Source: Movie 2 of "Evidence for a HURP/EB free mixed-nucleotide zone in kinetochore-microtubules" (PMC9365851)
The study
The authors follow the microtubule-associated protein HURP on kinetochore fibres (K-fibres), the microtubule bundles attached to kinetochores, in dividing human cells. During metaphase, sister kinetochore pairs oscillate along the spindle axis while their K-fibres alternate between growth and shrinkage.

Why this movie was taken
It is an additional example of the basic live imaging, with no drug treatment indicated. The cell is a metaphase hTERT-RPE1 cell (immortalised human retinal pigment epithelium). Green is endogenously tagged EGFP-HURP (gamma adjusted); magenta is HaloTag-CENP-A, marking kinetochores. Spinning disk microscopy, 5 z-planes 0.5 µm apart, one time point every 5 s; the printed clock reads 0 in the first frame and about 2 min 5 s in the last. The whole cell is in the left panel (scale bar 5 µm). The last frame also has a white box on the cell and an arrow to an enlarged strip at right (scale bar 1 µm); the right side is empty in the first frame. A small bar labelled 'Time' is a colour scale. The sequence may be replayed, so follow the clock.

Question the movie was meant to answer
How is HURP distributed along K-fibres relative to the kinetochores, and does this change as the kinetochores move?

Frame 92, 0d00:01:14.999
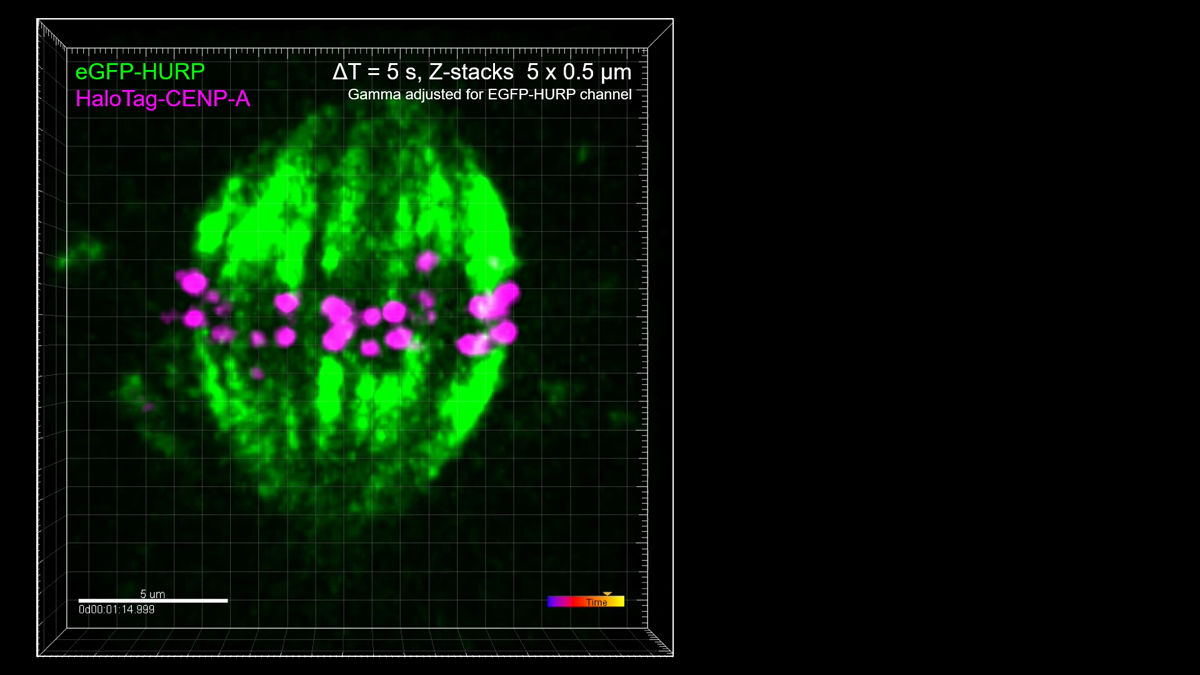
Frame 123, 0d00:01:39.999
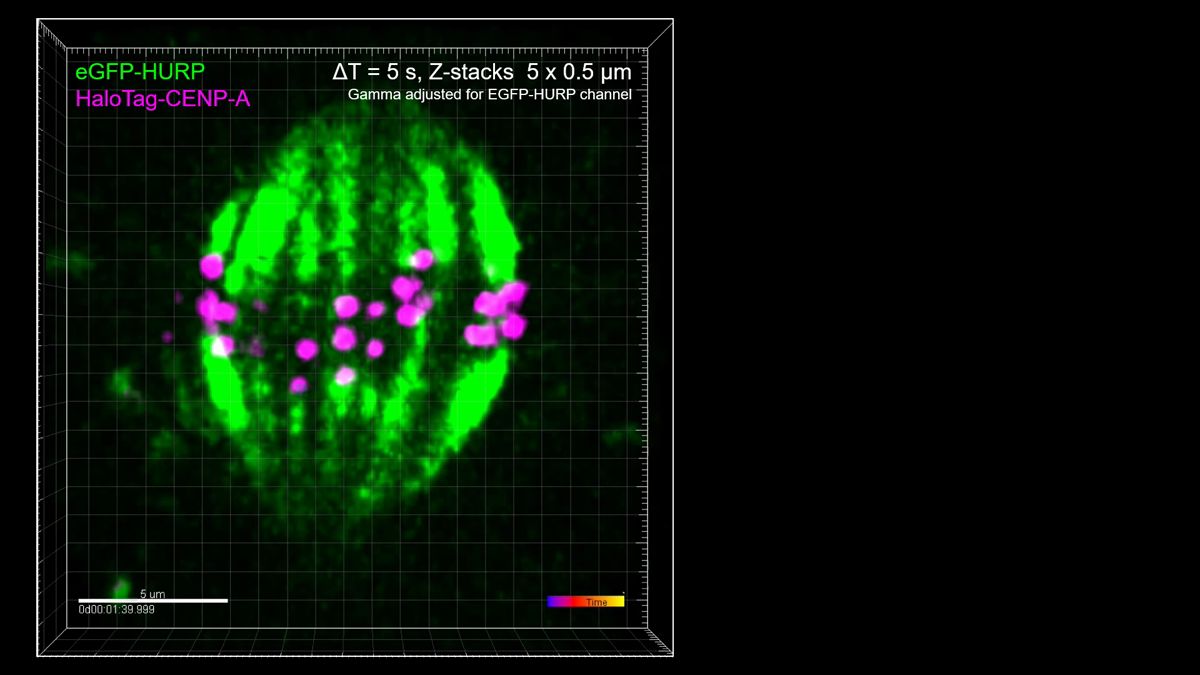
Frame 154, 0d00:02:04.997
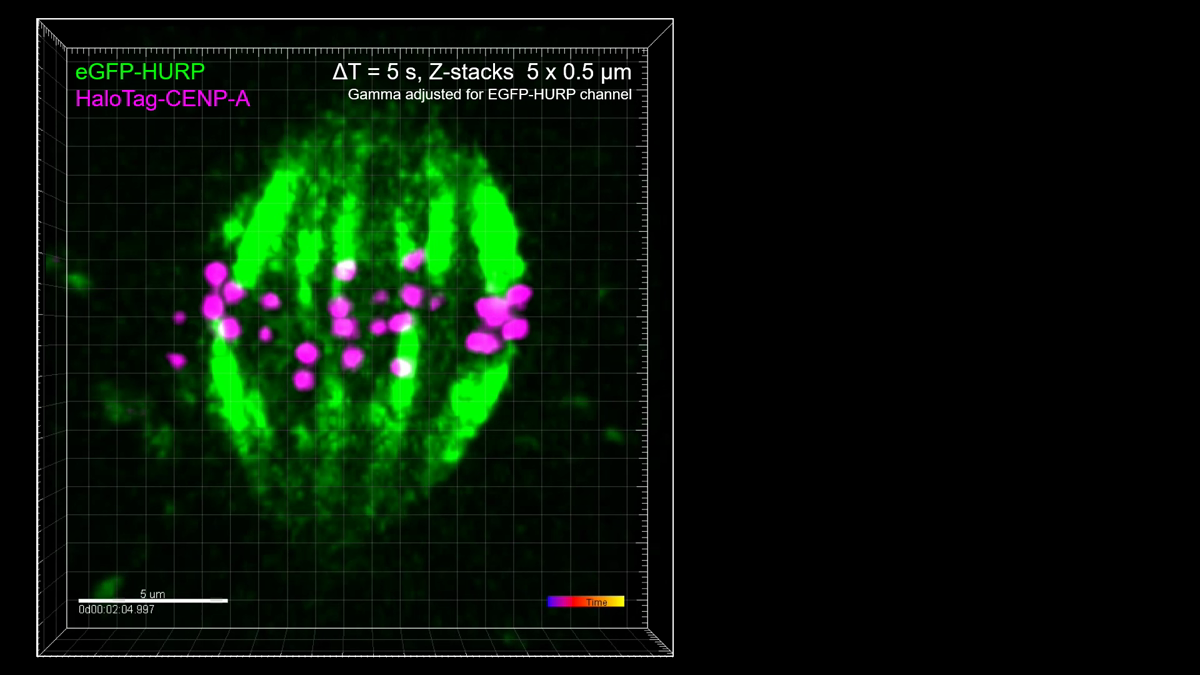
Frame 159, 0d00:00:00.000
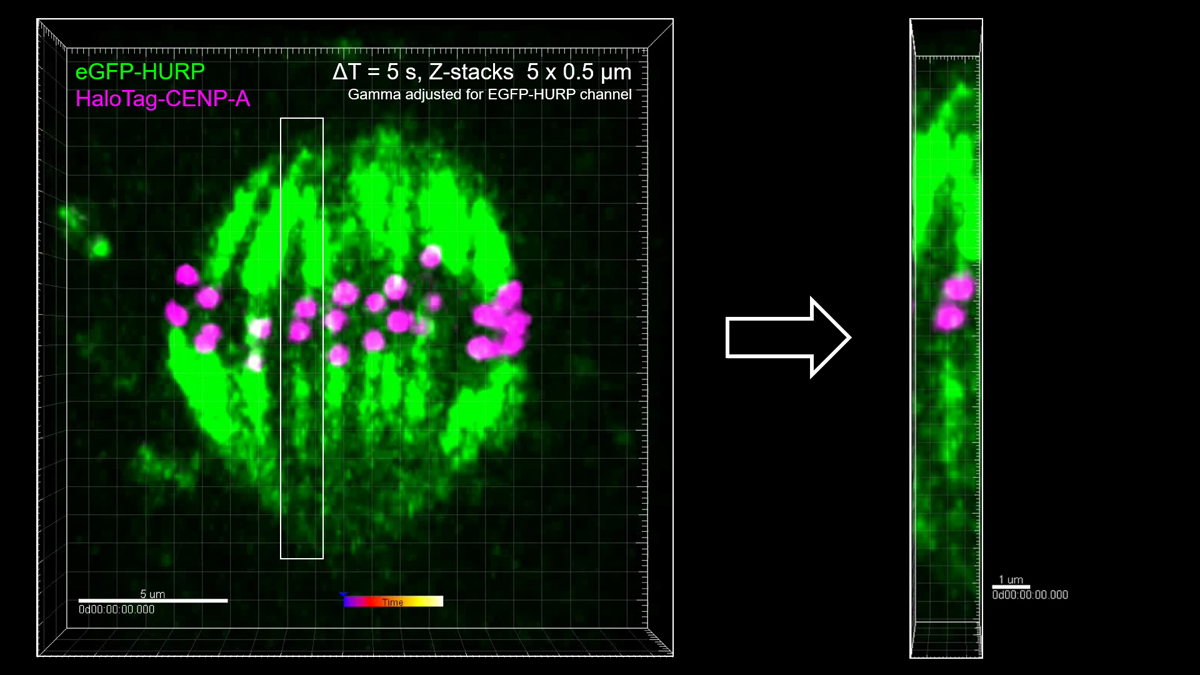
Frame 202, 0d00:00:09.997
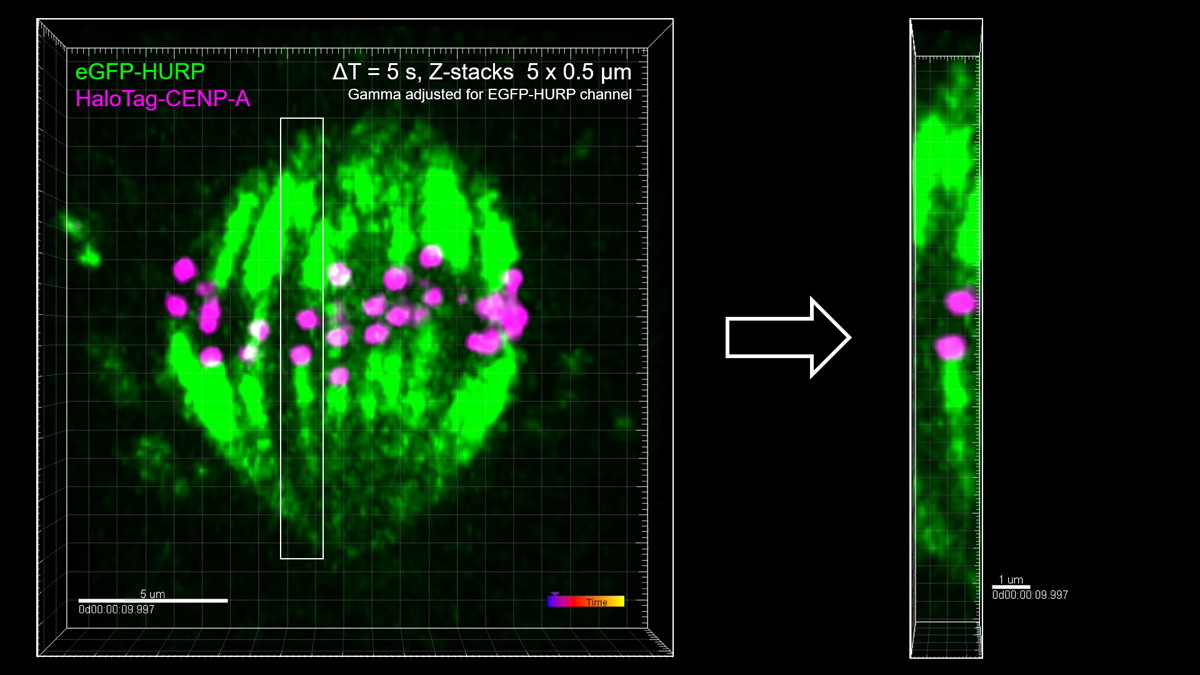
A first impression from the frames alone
A thin HURP strand thickens as a kinetochore moves poleward along it, and HURP fills the space behind that kinetochore. Seen: around 95-100 s only a thin HURP strand rises from the lower half-spindle to this kinetochore. By 105-125 s it is a thick, bright stripe while the kinetochore moves down it. By 120-125 s HURP also fills roughly 1.5 µm between this CENP-A spot and the next spot toward the equator. A shrinking K-fibre ending at the leading kinetochore cannot carry HURP on the chromosome side. Inference: HURP may be loading onto a shrinking fibre, while an antiparallel bridging fibre or a neighbour's K-fibre holds the HURP behind. If the two spots are sisters, this would be HURP in the inter-sister space, where bridging fibres are found in human cells.

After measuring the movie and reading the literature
Chromosome dot probably passes over a neighbour's fibre
In one event in one cell, a chromosome attachment point seems to slide down a bright HURP-coated fibre and leave HURP behind it, but the fibre's tip does not move with it, so the HURP behind most likely belongs to another fibre overlapping in the flattened image.

One event, one kinetochore, one cell. There is no depth information and no tubulin or PRC1 marker, so the overlap account below is inferred.

When a kinetochore moves poleward its K-fibre shortens at the kinetochore, so HURP on that fibre should lie only ahead. The first reader saw a thin strand thicken and HURP appear behind the moving kinetochore. Both are in the pixels. The strand widens from 0.20 µm at 95 s to 0.67 µm at 105 s and stays 0.70-0.79 µm, while a neighbouring fibre and both half-spindles do not brighten. The kinetochore, L, moves 1.8 µm poleward from 100 to 125 s, and HURP then occupies most of the 1.5-1.6 µm to the next spot. Green is gamma adjusted and near saturation, so amounts cannot be read.

The strongest measurement is the stripe's equatorial tip. At the lower thresholds it stays within about 0.1 µm while L moves 1.8 µm; at the highest it shifts at 125 s. A fibre shrinking at L would have retreated with it. L also sits 0.15-0.22 µm to one side. The movie is a shallow 5 x 0.5 µm stack, and the authors measured gaps on maximum projections. So the HURP behind L most likely sits on another fibre, about 70%, an option the first reader listed.

Why the stripe thickened is open. A spot above the tip, D, brightens in the same 10 s, as if a kinetochore and fibre entered the slab, and the two correlate at 0.66 (n = 14). But L's own poleward motion correlates at 0.72, and D was bright at 70-80 s without a bright stripe. D's distance to the tip, 0.44-0.87 µm, is ordinary (median of 254 spots 0.67 µm) and does not prove ownership. Loading onto L's fibre is equally plausible and is the paper's own result.

HURP on both sides of off-plate spots is near the shifted-spot rate: 4.1% v 5.3% (Movie 2), 6.0% v 10.0% (Movie 3), 7.4% v 6.2% (Movie 1, slightly above). The full sequence was not tracked elsewhere.

A bridging fibre remains possible, about 10%: L and U behave like sisters until 105 s, and bridging fibres lie about 0.24 µm from kinetochores. But no bright bundle continues into the other half-spindle. Source figures 1-4 and Supplementary Fig. 1 showed me nothing like it. Nothing new is established.

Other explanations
(a) HURP loads on L's own fibre as L switches to leading at about 100 s. For: timing, correlation 0.72, and the paper's own result. Against: cannot explain HURP behind L. About 50% that it contributes to the thickening poleward of L; about 5% as the whole account.

(b) A bridging fibre carries the HURP between sisters L and U. For: L and U stayed 0.8-1.3 µm apart from 60 to 105 s; bridging fibres lie 0.24±0.15 µm from kinetochores, like the offset here. Against: no bright bundle continues into the other half-spindle, and the tip follows neither L nor U. About 12%.

(c) L is pulled past its own persisting fibre (lateral attachment). No support beyond the picture; about 5%.

(d) Spot identity swap at 100-105 s in a crowded area: about 15% that pairings are partly wrong. The fixed tip from 105 s does not depend on it.

(e) Gain or bleaching as cause of thickening: excluded, as control fibre and half-spindles do not brighten.

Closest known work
Nearest: PMC9365851 (source, opened): same loading of HURP onto a leading, shrinking fibre. What is left over is HURP behind the leading kinetochore, most simply a projection overlap, so nothing new is established.
PMC4728446 (opened at passages): bridging fibres with PRC1 and EB3, 0.24±0.15 µm from kinetochores; no HURP mention in the passages retrieved.
PMC10361663 (opened at passages): HURP FRAP half-life about 25 s; no HURP between sisters in passages read.
PMC11549086 (opened at passages): HURP and Kif18A on microtubules; nothing on this geometry in passages read.
PMC7924949, PMC9640188: abstracts only; bridging fibres.

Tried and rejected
Second pass as replication: a replay. Display gain or bleaching: control does not brighten. HURP amount: saturation and gamma. Wide-strip kymograph: uninformative. Both-sides survey: flags the target at 115-125 s but is near chance; its null ignores axis curvature and crowding. D brightness as proof of focus entry: withdrawn, because L's motion correlates as well (0.72 v 0.66) and D was bright at 70-80 s without the stripe. D-to-tip gap as proof of ownership: compatible but not diagnostic.

